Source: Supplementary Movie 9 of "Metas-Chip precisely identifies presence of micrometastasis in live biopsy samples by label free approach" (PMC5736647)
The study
The authors culture single human umbilical vein endothelial cells (HUVECs) as sensing traps on gold microelectrodes, add cell lines or live lymph node, tumour or blood samples from people, and follow the HUVECs electrically and by time-lapse microscopy.

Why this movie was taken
Samples from patients also contain immune cells, so the authors filmed white blood cells (WBCs) together with HUVECs as well as cancer cells with HUVECs. The supplement lists this file as a WBC among HUVECs. The view is a single panel of transmitted light microscopy; no fluorescent marker is mentioned, so colours are not a readout. The magnification differs between the first and last frames. Not stated for this movie: the source of the WBC, whether the cells are on the chip or in an ordinary dish, which cell in view is the WBC, whether other cell types are present, the frame interval, total duration and scale. No clock or scale bar is visible in the first and last frames.

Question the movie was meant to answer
How does a white blood cell behave among HUVECs, and do the HUVECs change in shape or attachment when it is near them?

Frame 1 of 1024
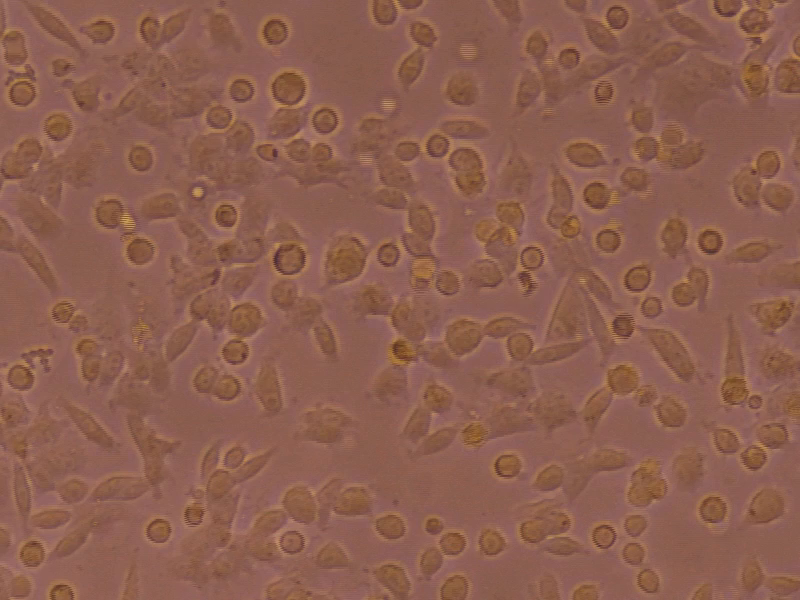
Endothelial cells normally line vessels as a flat sheet, anchored to matrix by integrins and to each other by VE-cadherin junctions. White blood cells interact with that lining constantly: in inflamed vessels, selectins slow them, and leukocyte integrins then grip endothelial ICAM-1 so that they can crawl and squeeze through, usually without destroying the barrier. The experiment asks whether a leukocyte among HUVECs simply moves past them or makes them contract, round up or let go, changes that would matter for an electrical sensor that reads cell attachment.

Here the adherent cells have not formed a sealed monolayer. Thin, spread cells, spindle and triangular cells with tapering ends, and small overlapping clusters are separated by bare substrate, so many cells have free edges to extend or retract. Among them sit many rounded cells with sharp halos, thick in profile and probably weakly attached or resting on top; they could be leukocytes, or HUVECs that are unspread, dividing or detaching. A few carry comb-like stripes, an interlacing effect suggesting they are drifting in the medium. Shape alone cannot identify the WBC, since the rounded cells vary widely in size; sustained crawling with changing shape would be better evidence. This single frame shows no response yet, only the mixed starting state.

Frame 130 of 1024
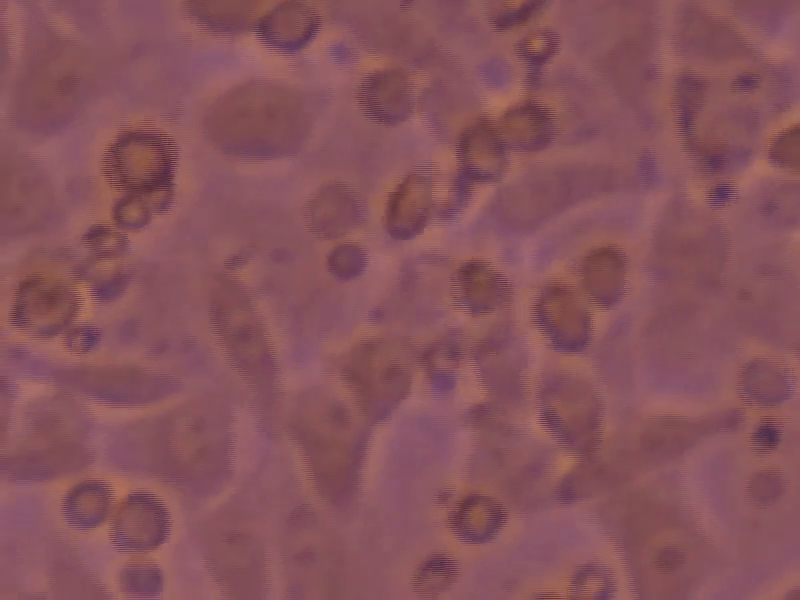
The cell now labelled as the WBC behaves like a migrating leukocyte. First small and round, it turns oval, closes on a round neighbour, works around that cell's edge while becoming two-lobed and angular, then moves on to the lower end of a spread, wedge-shaped endothelial cell. The view is magnified and recentred, so I judge this travel against cells that keep their spacing, and the gap to the HUVEC clearly closes. In other work, leukocytes move like this by pushing out an actin-rich front while myosin II squeezes the rear, with adhesions weak enough to release quickly. That is probably happening here, although an occasional push from a neighbour could contribute. One approach does not show chemotaxis.

The stay at the HUVEC is short, roughly frames 81–97. The WBC flattens and becomes ragged there, then backs away into a group of small angular cells and most likely leaves as the oval cell on their far side. The label fades while it is among them, so a swap is possible. The contacted HUVEC keeps a broad, flattened outline, with no rounding or release. The encounter looks like brief contact rather than damage, and no passage under or through the endothelial cell is resolved.

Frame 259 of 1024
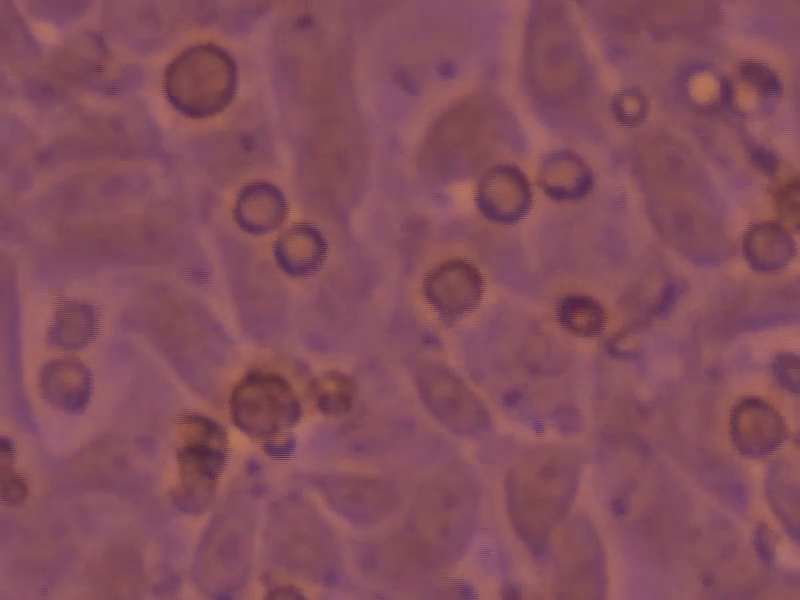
Two processes run side by side: a small cell patrols, and a rounded cell near the blebbed clump divides. Judged against the slender endothelial cell and the clump, which hold their places while the view shifts, the small cell loops rather than travelling one way. It passes the slender cell, doubles back past the clump, touches a small ring-shaped cell, runs out toward a group of round cells, then returns by the clump to the ring-shaped cell again. Its outline keeps changing from ragged to oval to teardrop while round cells stay put, which fits amoeboid crawling and rules out simple drift. It can be followed almost throughout and is my best WBC candidate, though it carries no label and came from among similar cells.

The dividing cell stays large and smoothly round, then within a few frames (about 201–207) elongates, pinches at its middle and separates into two equal, touching daughters. That is cytokinesis, in which an actomyosin ring constricts a cell rounded for mitosis. Some rounded cells are therefore dividing rather than damaged. Whether this one is a HUVEC is not shown.

Most spread HUVECs stay flat. The slender cell appears shorter by the end, perhaps through contraction, but it remains attached although the small cell passed close to it more than once.

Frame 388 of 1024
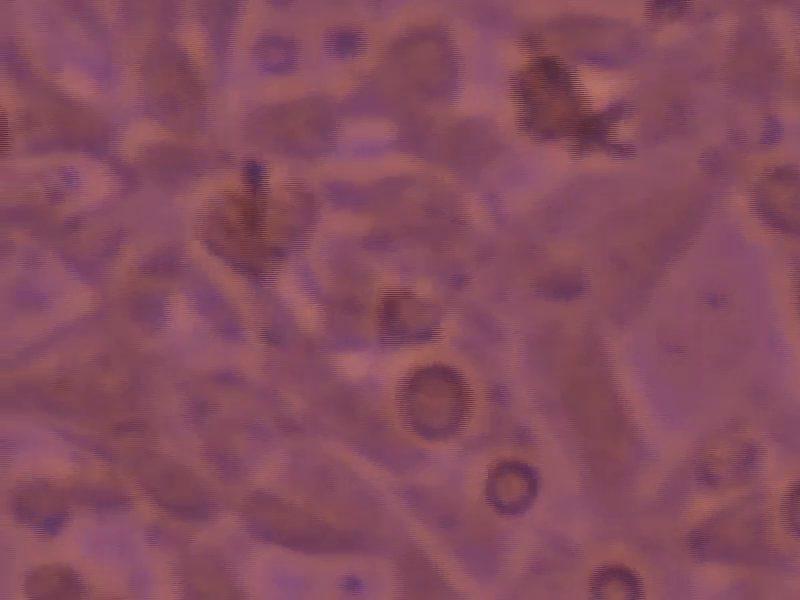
A spread endothelial cell beside the bare patch rounds up and then collapses, while the WBC candidate patrols close by. The cell keeps a stable wedge shape until the small cell comes up to its lower edge at about frame 283. From about 287 to 297 the HUVEC draws in its point and becomes a thick, smooth dome. A few frames after 303 the dome abruptly shrinks and fills with dark inclusions, and by the end only a pale, speckled remnant lies there. The flat triangular cell below it was already present, so this is not a division. Rounding followed by sudden shrinkage suggests death, probably with loss of membrane integrity, though no death marker is used.

The small cell is within about its own diameter as rounding begins, has left before the collapse, and touches the shrunken cell afterwards. The timing makes a WBC effect possible, but clear contact at onset is not resolved, and one coincidence cannot separate provocation from a cell already failing.

The candidate then wedges between the two daughters of the earlier division. They part as it enters, later touch again, then separate without it, so it can nudge loosely held cells. It crosses the bare patch, revisits a daughter and the blebbed clump, and ends beside a large round cell. Other spread HUVECs bordering the patch remain attached.

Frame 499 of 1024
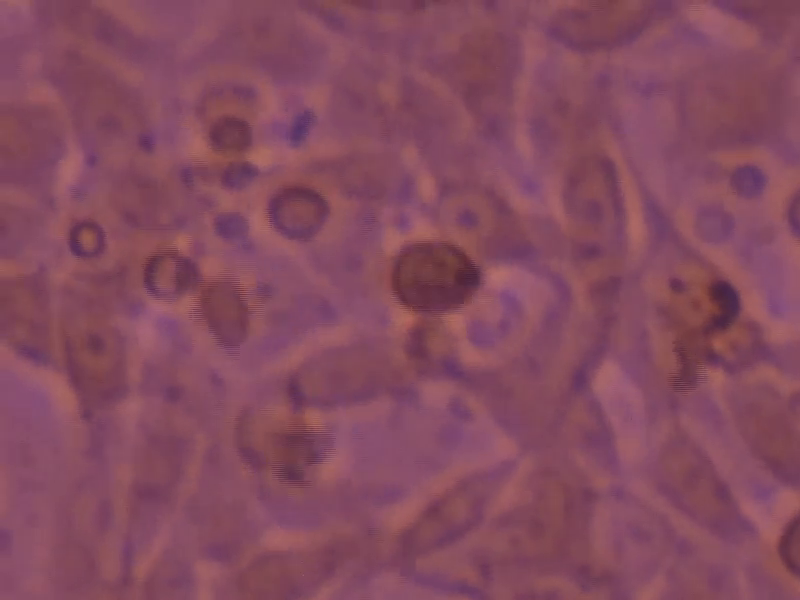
Small cells cross the bare patch one after another while the endothelial cells around it hold on. The WBC candidate enters first, turning star-shaped, then bent, and reaches the large round cell on the far side at about frames 425–430. A second small cell, oval at the patch's lower margin, then moves inward, rounds up, sends out a protrusion and reaches a pale cell below the large round cell by about 469. Several round neighbours keep their places relative to the spread cells, so selective travel favours active leukocyte-like migration over flow. With at least two motile cells mingling at the large cell, I can no longer say which one arrived first.

The large round cell stays beside a flat, vacuolated endothelial cell throughout. A smaller, darker outline overlaps it repeatedly from about 445, shifting sides, and it ends as a single oval with a dark cap, perhaps a bleb or an attached small cell. It neither divides nor spreads here, so its roundness alone does not indicate mitosis. The vacuolated neighbour stays attached.

The blebbed clump keeps its position but rearranges its lobes, as in cortical blebbing or cell death; small motile cells pass beside it, so contact with them may contribute. A spindle cell's body seems to slide along its process past the patch, probably ordinary endothelial migration.

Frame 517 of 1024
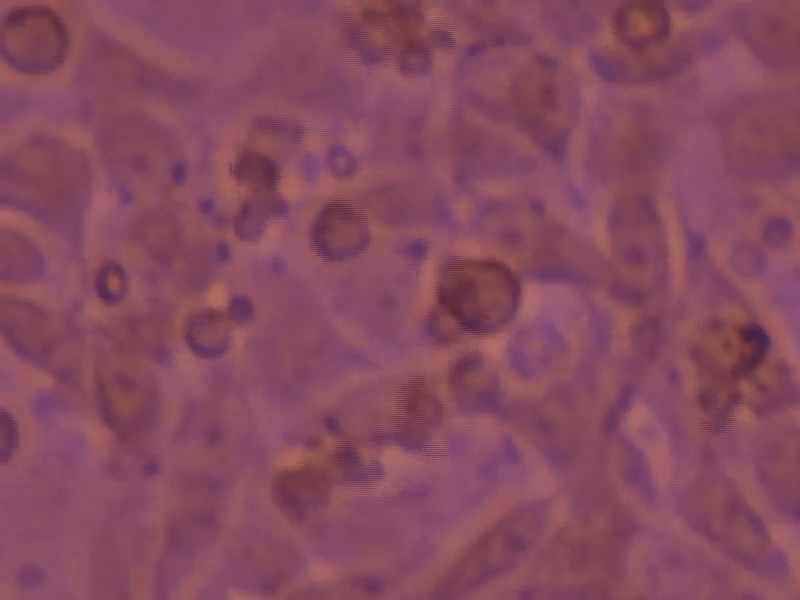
At least two small cells crawl rapidly among stationary endothelial cells, behaviour typical of leukocytes. The oval one beside a haloed round cell rounds up, crosses the flat cell surface toward the large round cell, turns angular, then passes over a flattened endothelial cell above the bare patch. Round and spread neighbours keep their spacing, so flow would have to be oddly selective. Its changing shape and turn suggest actin-driven steering on weak adhesions, though whether it follows any cue is unknown.

The dark cap on the large round cell was probably a separate small cell rather than a bleb. The cap shifts across the large cell and disappears as a small cell emerges on the opposite side, separates as a ring, then apparently tucks back against it. This repeated contact could be leukocyte probing, but no killing follows: the large cell stays whole and round, and the vacuolated HUVEC and the cell crossed over remain spread.

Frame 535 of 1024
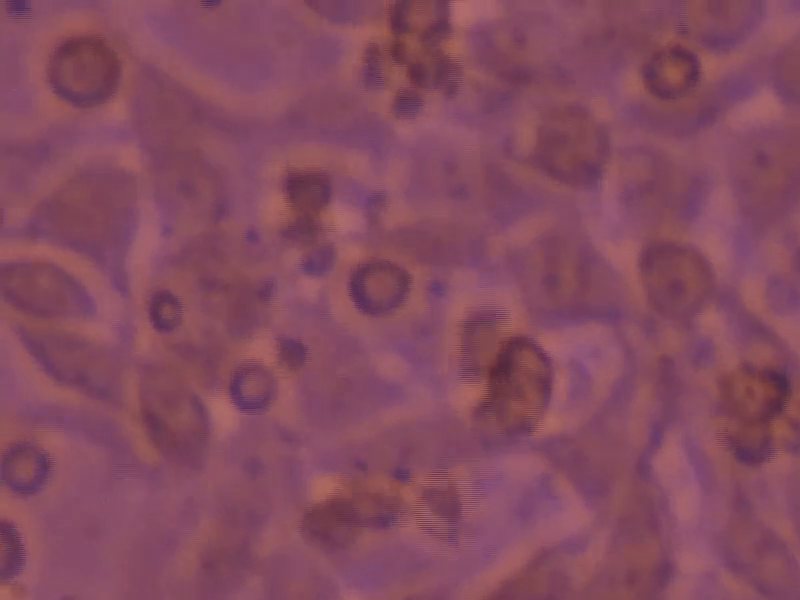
At least one small cell keeps returning to the large round cell, moving around its edge, pulling away as a narrowed body, then making contact again on another side. A second small cell just below ends up overlapping it, while nearby round cells hold their spacing. This repeated reversal weakens drift as an explanation and fits leukocyte probing through short-lived adhesions, though I cannot say what holds the cells there. The large cell now looks oval and shifted along the vacuolated HUVEC. It may be weakly anchored and pushed, but overlapping outlines could exaggerate this, and no bursting or killing is visible.

Another small cell moves over the bare patch to the blebbed clump, backs off and turns angular, so motility is not confined to one target.

The vacuolated HUVEC stays spread. Farther off, a slender endothelial cell becomes shorter and broader, and the cell above it more compact. Contraction or early mitotic rounding is possible; neither cell shows clear WBC contact.

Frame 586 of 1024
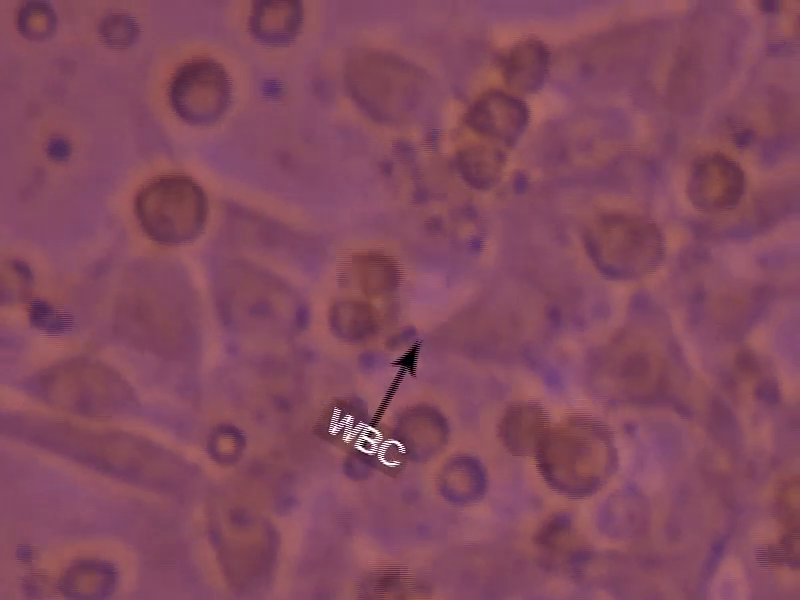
A small cell breaks contact with the large round cell and crosses several of its own diameters of endothelial surface to settle against another round cell, between about frames 571 and 579. The returning "WBC" label appears on this path, so the authors identify this traveller as the leukocyte, although a few frames are blurred by its speed. The speed fits amoeboid crawling, with actin pushing the front and weak adhesions releasing behind.

Other small cells keep touching the large cell on changing sides, yet it becomes round again without bursting. Its oval shape was therefore probably temporary deformation or overlap, and the vacuolated HUVEC beside it stays spread.

A haloed round cell also leaves its small neighbour and moves step by step past another round cell that stays put. It keeps its shape, so crawling and passive displacement are both possible.

Farther off, the slender endothelial cell that had broadened becomes smaller and ends as a narrow, dark-speckled strip, from shrinkage, early death or partial covering by its neighbours. The compact cell above it stays compact with a sharper rim, so mitotic rounding remains possible for that one. Neither change follows visible WBC contact.

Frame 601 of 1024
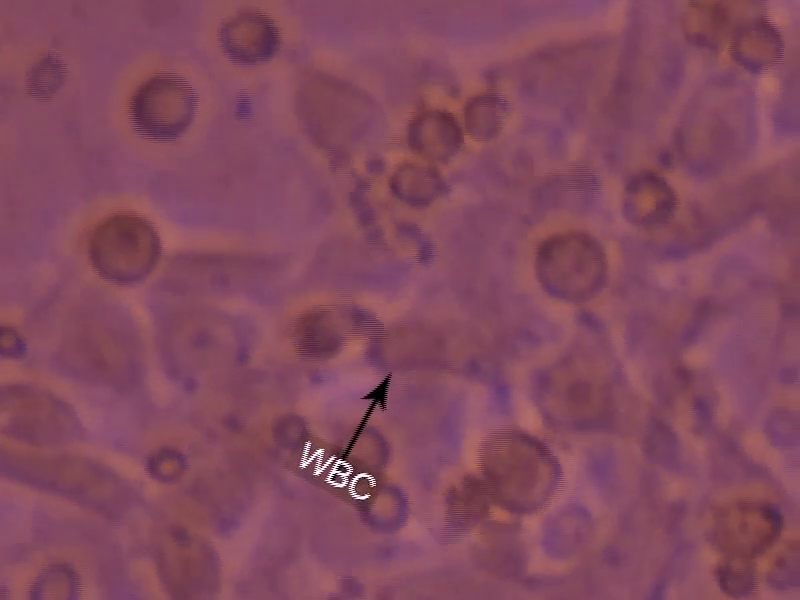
The labelled WBC stops being visible as a raised cell at the edge of a spread endothelial cell. It leaves the round cell it was resting against, sits briefly as a clear round body beside the HUVEC's tapered end (about frame 587), and two frames later is gone. At that moment the tapered end becomes blunt, darker and sharply bordered, and the label stays on this patch. The WBC has probably flattened tightly onto the HUVEC or slipped its body beneath the edge, making that region thicker. In other work, T cells that pass under endothelium flatten and crawl in the tight space beneath (PMC5810271). Local contraction of a weakly held HUVEC edge could look similar, and the two may have happened together. The HUVEC body stays attached.

A much smaller body keeps flipping between a dark bar and a ring in the gap beside the remaining round cell. It is about half the WBC's diameter and behaves like a tumbling disc, so it is probably a platelet, red cell or fragment rather than a crawling leukocyte.

Farther off, an oval, fairly flat cell becomes steadily round and stays so, perhaps entering mitosis or loosening its grip, without obvious WBC contact.

The small cell against the large round cell turns lumpy, through ruffling, blebbing or early death. The large cell stays intact.

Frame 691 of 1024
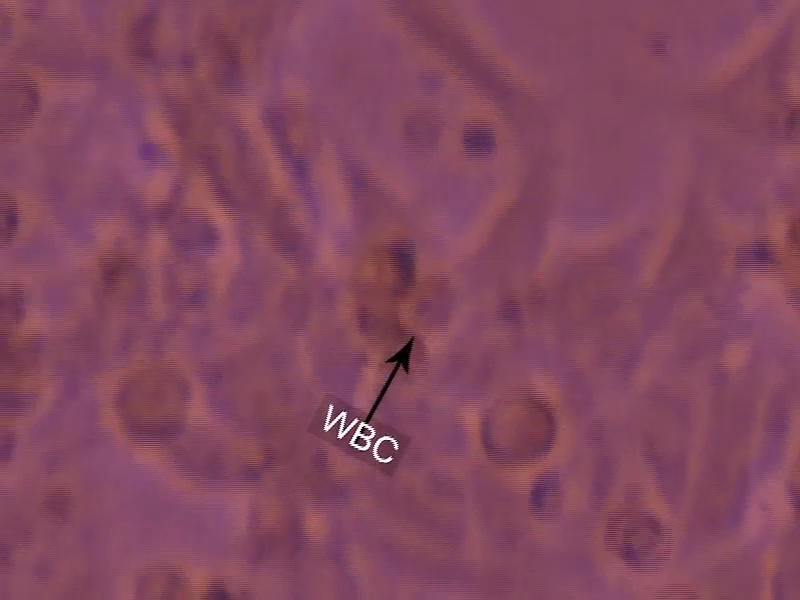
The labelled WBC travels for about sixty frames with almost no visible body, then reappears and crosses open ground. The label moves along the endothelial sheet, over which only faint, flat outlines can be seen, until at about frame 663 a dark cell emerges at the tapered entrance to a clear area. There it rounds up, becomes oval, crosses the area beside a slender HUVEC and reaches a cluster of round cells by about 687. Crawling beneath the endothelial cells is the likeliest explanation: leukocytes seen on top of cells elsewhere in this movie keep a sharp outline, and T cells under endothelium are known to flatten (PMC5810271). Optics cannot prove it here, because the track in this stretch rests on the authors' label. The slender HUVEC stays elongated and attached, and the sheet shows no obvious gap along the path.

Elsewhere, the cell that had become round abruptly shrinks by about two-fifths of its diameter within about four frames (607–611) and turns dark and granular, while the round cell beside it does not change. Sudden loss of volume fits membrane failure and death better than division. No visible WBC touches it. The large round cell visited by small cells also turns irregular, with an unclear fate.

In a chain of round cells, a string of small blobs disappears as one cell becomes larger and smoothly round. The lumpy small cell beside the large round cell becomes smoother, so early death there now looks less likely than reversible blebbing or ruffling.

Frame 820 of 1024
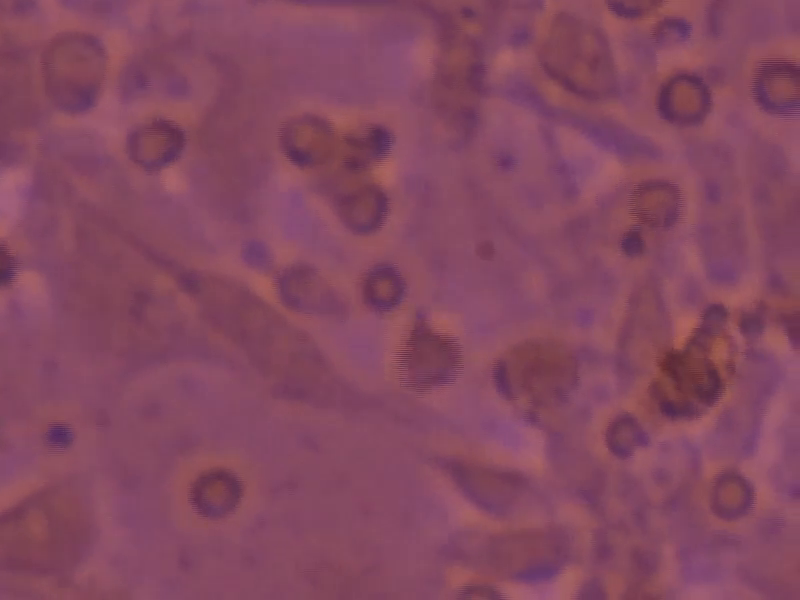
The WBC leaves the far side of the round-cell cluster and patrols widely, now in full view. It comes back toward a group of three round cells, loops through the clear space beside them, turning angular and star-shaped as it goes, and touches a small ring-shaped cell. It then rounds the tapered tip of a slender endothelial cell and contacts a round cell on the open ground beyond. That round cell stays behind, so this contact is brief too. The WBC returns across the slender HUVEC itself at about frames 781–785, rounding up on it and keeping a sharp outline, so it probably passes over rather than under.

As it leaves, a drawn-out tail points back toward the crossing (about 785–791). This is probably a uropod, the rear that RhoA and myosin contraction normally retract in neutrophils (PMC3808352). The label fades only near 815, and the same cell carries on as the teardrop at the end, with its point trailing.

The slender HUVEC stays long and attached, so a crossing alone does not detach it. A small round cell near the path shifts against the trio, probably weakly held and nudged.

Near the teardrop, a large, sharply round cell becomes flatter and granular. Respreading is possible, but early damage is not excluded, and no WBC attack on it is visible.

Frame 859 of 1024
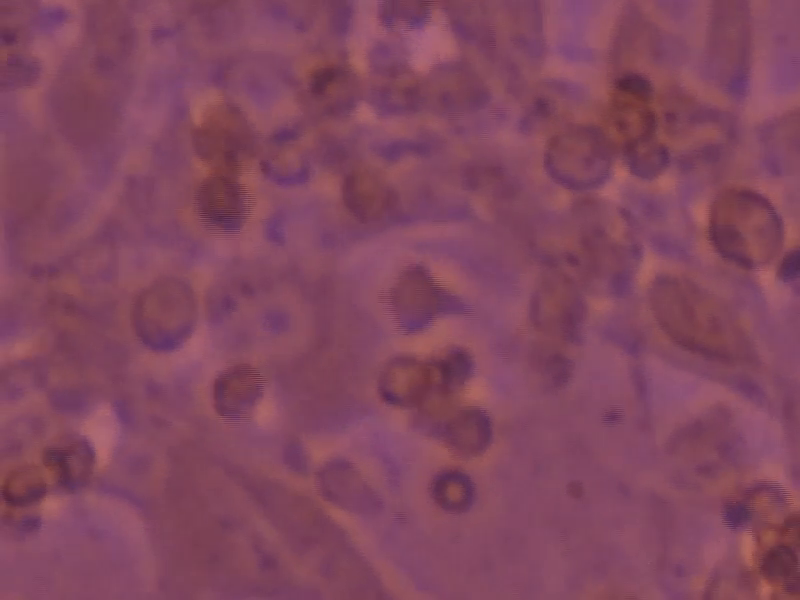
The WBC crawls in an arc around the group of three round cells, from beyond their underside, past the lumpy endothelial strip, to the opposite side. It turns angular, blurs as it crosses the strip, then rounds up just past it with a thin tail still reaching back to the strip (about frames 843–847), and finally becomes a teardrop whose point trails the latest leg of the path. A tail that stays behind at the last contact and changes direction with the path supports a uropod, with actin probably extending the front and myosin II retracting the rear. The WBC label is absent, but the cell can be followed frame by frame from the stretch where it was still marked, so I treat it as the same cell.

The trio stays together and the strip stays attached, so the passage causes no visible release. The small haloed cell beneath the trio closes up and then separates slightly while the WBC is on the far side, so nudging cannot explain all of its movement.

Meanwhile, another round cell moves past a small dark body and settles against the blebbed clump, through crawling or loose attachment. A cell at its edge has rounded into a thick oval, then abruptly fades to a granular outline (about 849–857), probably dying. The round cell lies against it, so a contact effect is possible but untested.

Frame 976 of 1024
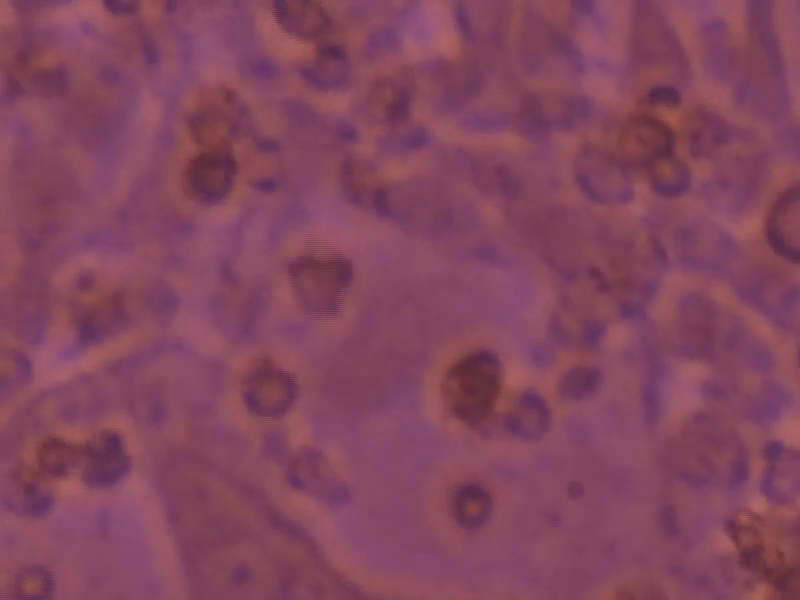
The WBC now patrols back and forth over the same broad endothelial cell instead of travelling on. It keeps its trailing point, reaches the lumpy strip as an oval, reverses, comes back beside the trio, then crosses several of its own diameters to the far side and turns angular. Such reversals fit leukocyte searching, with actin fronts forming at new places on weak adhesions. The cell beneath remains flat, with no release.

The trio breaks up: two cells become one dark, compact body that shifts toward the strip with a round neighbour beside it. Stacking, aggregation or engulfment could explain this; fusion is not shown.

Across the endothelial cell, a large round cell swells to nearly twice the WBC's diameter, then from about frame 919 collapses within about ten frames to two-thirds of its width and turns granular. Membrane failure in a dying cell is probable, though respreading is possible. The tracked WBC is far away, but a second small motile cell, which has been changing shape near it throughout, turns angular and comes up to within about half its own diameter just as the collapse begins, then moves off. A bright gap stays between them, so contact is not resolved and killing is not shown. The collapse makes damage a more serious alternative for the similar granular cell seen earlier.

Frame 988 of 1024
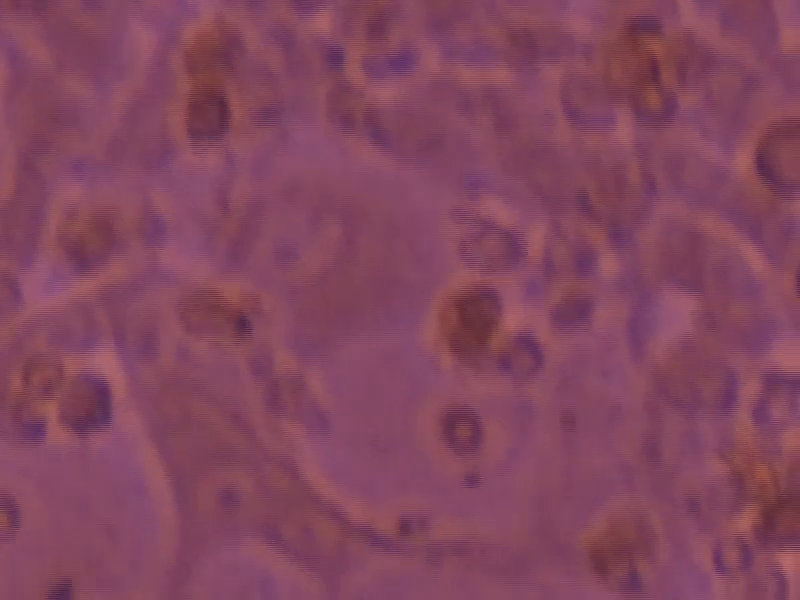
The WBC reverses again and crosses the broad endothelial cell, covering about three of its own diameters to stop beside the dark compact body near the strip. Early on it carries a small knob at its rear, probably a uropod squeezed by myosin II. It then turns angular and ends paler and rounder, which fits an actin-rich front spreading and stalling on contact. Its path skirts the endothelial nucleus, whose oval outline and nucleolus are now clear. The nucleus does not visibly shift and the cell stays spread, so rapid passage leaves no resolved deformation or release. Travel over or under the cell is still unresolved.

The second motile cell, round and haloed at first, becomes squarish, then elongates with a dark spot at its rear as it moves the other way. It alternates between round pauses and angular movement and is probably another leukocyte, so a round cell here may be only a pausing migrant. The dark body and its neighbour stay paired.

